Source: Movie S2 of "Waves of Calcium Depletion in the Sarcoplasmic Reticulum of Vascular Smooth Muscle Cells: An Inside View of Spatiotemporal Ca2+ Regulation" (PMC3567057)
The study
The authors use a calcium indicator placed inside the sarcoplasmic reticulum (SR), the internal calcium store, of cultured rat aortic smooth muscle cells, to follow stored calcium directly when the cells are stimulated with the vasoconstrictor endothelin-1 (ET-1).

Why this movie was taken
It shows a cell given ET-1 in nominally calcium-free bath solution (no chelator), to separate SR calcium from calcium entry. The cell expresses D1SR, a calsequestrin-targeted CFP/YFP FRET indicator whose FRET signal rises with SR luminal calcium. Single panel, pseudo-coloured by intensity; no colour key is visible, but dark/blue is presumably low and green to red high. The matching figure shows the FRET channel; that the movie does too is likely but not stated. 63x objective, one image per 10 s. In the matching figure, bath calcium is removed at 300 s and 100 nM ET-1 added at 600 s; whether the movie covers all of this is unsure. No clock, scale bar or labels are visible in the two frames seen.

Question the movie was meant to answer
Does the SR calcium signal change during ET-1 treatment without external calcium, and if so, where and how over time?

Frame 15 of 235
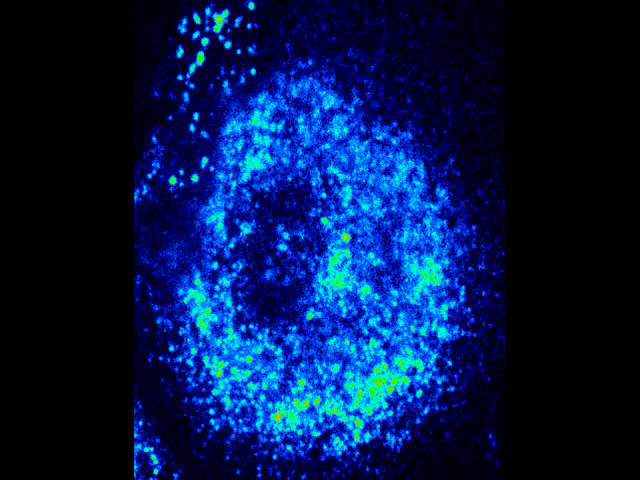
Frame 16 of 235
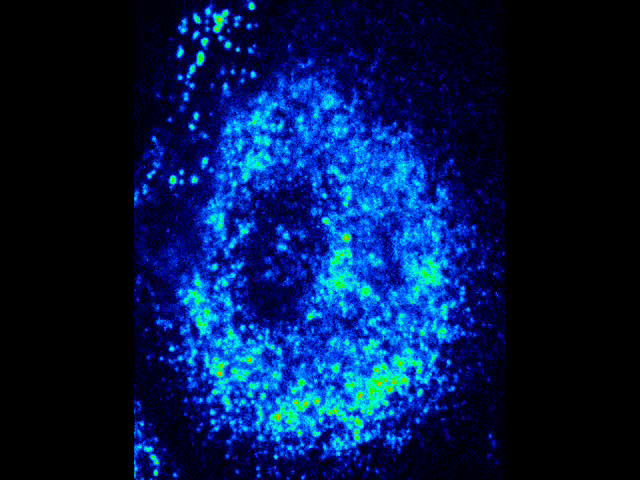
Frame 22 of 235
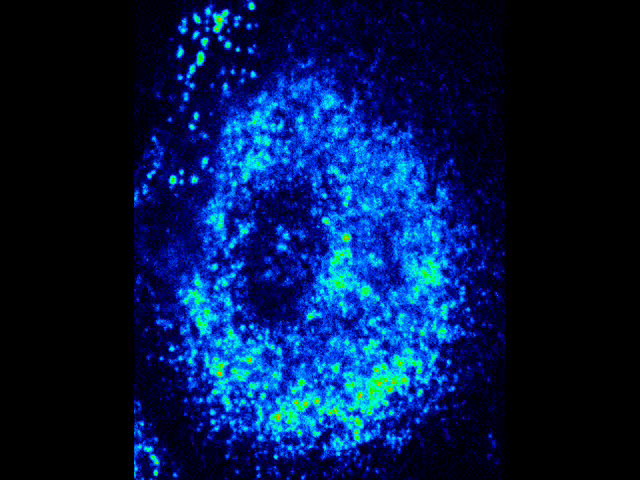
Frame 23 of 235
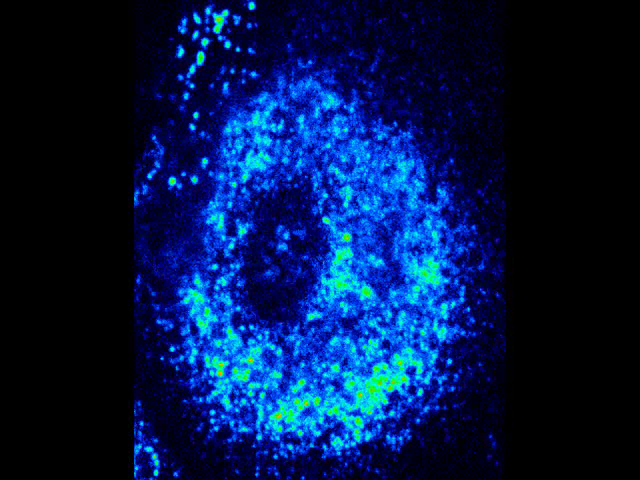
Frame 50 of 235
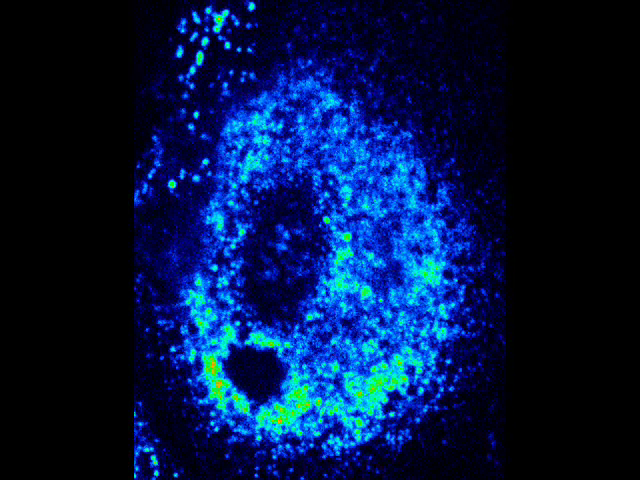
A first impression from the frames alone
SR puncta brighten and condense at the future gap site before any gap is visible. At frames 23-34 puncta strengthen only in the patch where the gap then opens. By frame 34 the patch has become a coarse bright mesh with small dark pores, and the next distinct image shows one sharp gap. This precursor marks the site about 10-20 s ahead at the nominal rate. Possibilities include local calcium overload that triggers release (known store-overload behaviour in muscle), SR crowded by a vacuole swelling just outside the focal plane, or several tiny vacuoles that later merge. The pores at frame 34 make the last two attractive. Order and place are seen; mechanism is inference.

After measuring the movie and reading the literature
Store brightens and shifts before a gap opens
Just before a dark hole opens in one muscle cell's calcium store, the store there brightens, as the authors reported, but its bright dots have also begun to move outward, so part of the change may be physical pushing and not only calcium.

The test that would settle the mechanism cannot be run here: it needs the YFP or CFP images, or a z-stack, and the movie has one pseudo-coloured channel. What follows separates what is seen from what is inferred.

The SR does brighten where a dark hole later opens. Each acquired image is held for about 7.5 file frames. In the patch that becomes the hole the signal climbs from 78.8 to 91.7 over frames 15-37 while the rest of the cell falls from 57.2 to 52.3. A slow rise over three images is followed by a ring-shaped jump in the last image before the hole. The reader dated the jump slightly early.

This is the source paper's main claim. Figures 4 and 5A show this same cell with the patch circled, and read a rise in luminal calcium that primes IP3 receptors. It did not repeat in Movie S3, where the site rose no more than the cell: 1 of 2 events here, against n=5 in the paper.

What the paper does not mention is motion. In the same image as the jump, SR puncta have moved outward from the future hole: 1.79 px close by, 0.70 px farther out, none beyond 80 px. Earlier steps, 227 other centres and brightening-only controls show no such motion, and window size does not matter. In S3 motion appears only with the hole. So motion before a visible hole is 1 of 2 cells; motion while the hole grows is 2 of 2.

This points to something expanding near the focal plane, but the evidence is divided. Outward motion in the plane should lower the summed signal around the site by 1-13%; instead it rose by 9-24%. Either SR was also pushed into the plane, which is untested, or calcium truly rose. Once the hole is open, signal within 80 px stays near its earlier total in S2 until frame 64, as displacement predicts, but S3 loses 13% by frame 67. The slow early rise has no outward motion. The paper's ratio data, the xestospongin block, the refilling, and ER-Tracker filling one hole favour calcium; the ER-Tracker patch was, however, already D1SR-poor beforehand. The darkness of the hole settles nothing, since the calcium-free indicator is itself dim.

I rate a mechanical contribution to the jump at about even odds. The observation is already published; the new part is one measured motion in one cell. If YFP brightens and then vanishes with FRET, crowding is right; if it stays level, the authors are.

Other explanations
1. Authors' reading: local luminal calcium rise, then IP3-receptor release. FOR: ratio data in 5 cells, Xes-C block, refilling; the motion-free slow rise; the net gain of signal that in-plane motion cannot give. AGAINST: does not itself move puncta; absent at S3's site. About 0.25 as sole cause of the jump.

2. Both: calcium change and swelling, or contraction of surrounding cytoplasm away from the site. Fits the motion, the signal gain and Xes-C. About 0.25; not separable from 1 or the best account with one channel.

3. Several tiny vacuoles that merge. Dark pores are visible at frame 37, but in one image of one cell. Untested; about 0.1, as a variant of the best account.

4. Focus, drift, bleaching, display scaling. One whole-cell step exists (7->15, +4.4), but the later rise is local and against a falling cell mean. Below 0.03 for a global cause; a local axial shift is part of the best account.

5. Codec or blending. Measurements use last-of-hold frames and motion is absent elsewhere. Below 0.02.

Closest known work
Nearest: PMC3567057 (source; opened and read). Same cell, same pre-gap brightening. Left as new: the outward motion of puncta in that same image, 1 of 2 cells.

PMC7259957 (opened by term search, no match; abstract seen): its abstract says high physiological luminal calcium inhibits the InsP3 receptor, opposite in sign to the source paper's luminal activation; no imaging of this event.
PMC11542918 (opened by term search; only a reference-list hit; abstract seen): one giant vacuole by a macropinocytosis-like process; different cells and trigger.
PMC8634630 (opened by term search; title seen): SR swelling in arterial smooth muscle after exercise; no live hole.
PMC4303308 and PMC7031342 (not opened): endocytic vacuoles in acinar cells; SR vacuolization on REEP5 loss.
Searches for a mechanical reinterpretation found none, in the openly licensed literature only.

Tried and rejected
Global brightness steps: rejected. Brightening that mimics motion: rejected by two synthetic controls. Chance motion: rejected, 227 null centres. Window-size dependence: rejected. Pure in-plane crowding: rejected, wrong sign. Generality of the precursor: not supported, absent in S3. Signal conservation as a rule: holds roughly in S2 within 80 px to frame 64, fails in S3. Gap darkness as proof of missing SR: withdrawn. Pores as separate vacuoles: undecidable from one image. Colour inversion is approximate (residual about 8 units) and summed signal assumes a linear scale.

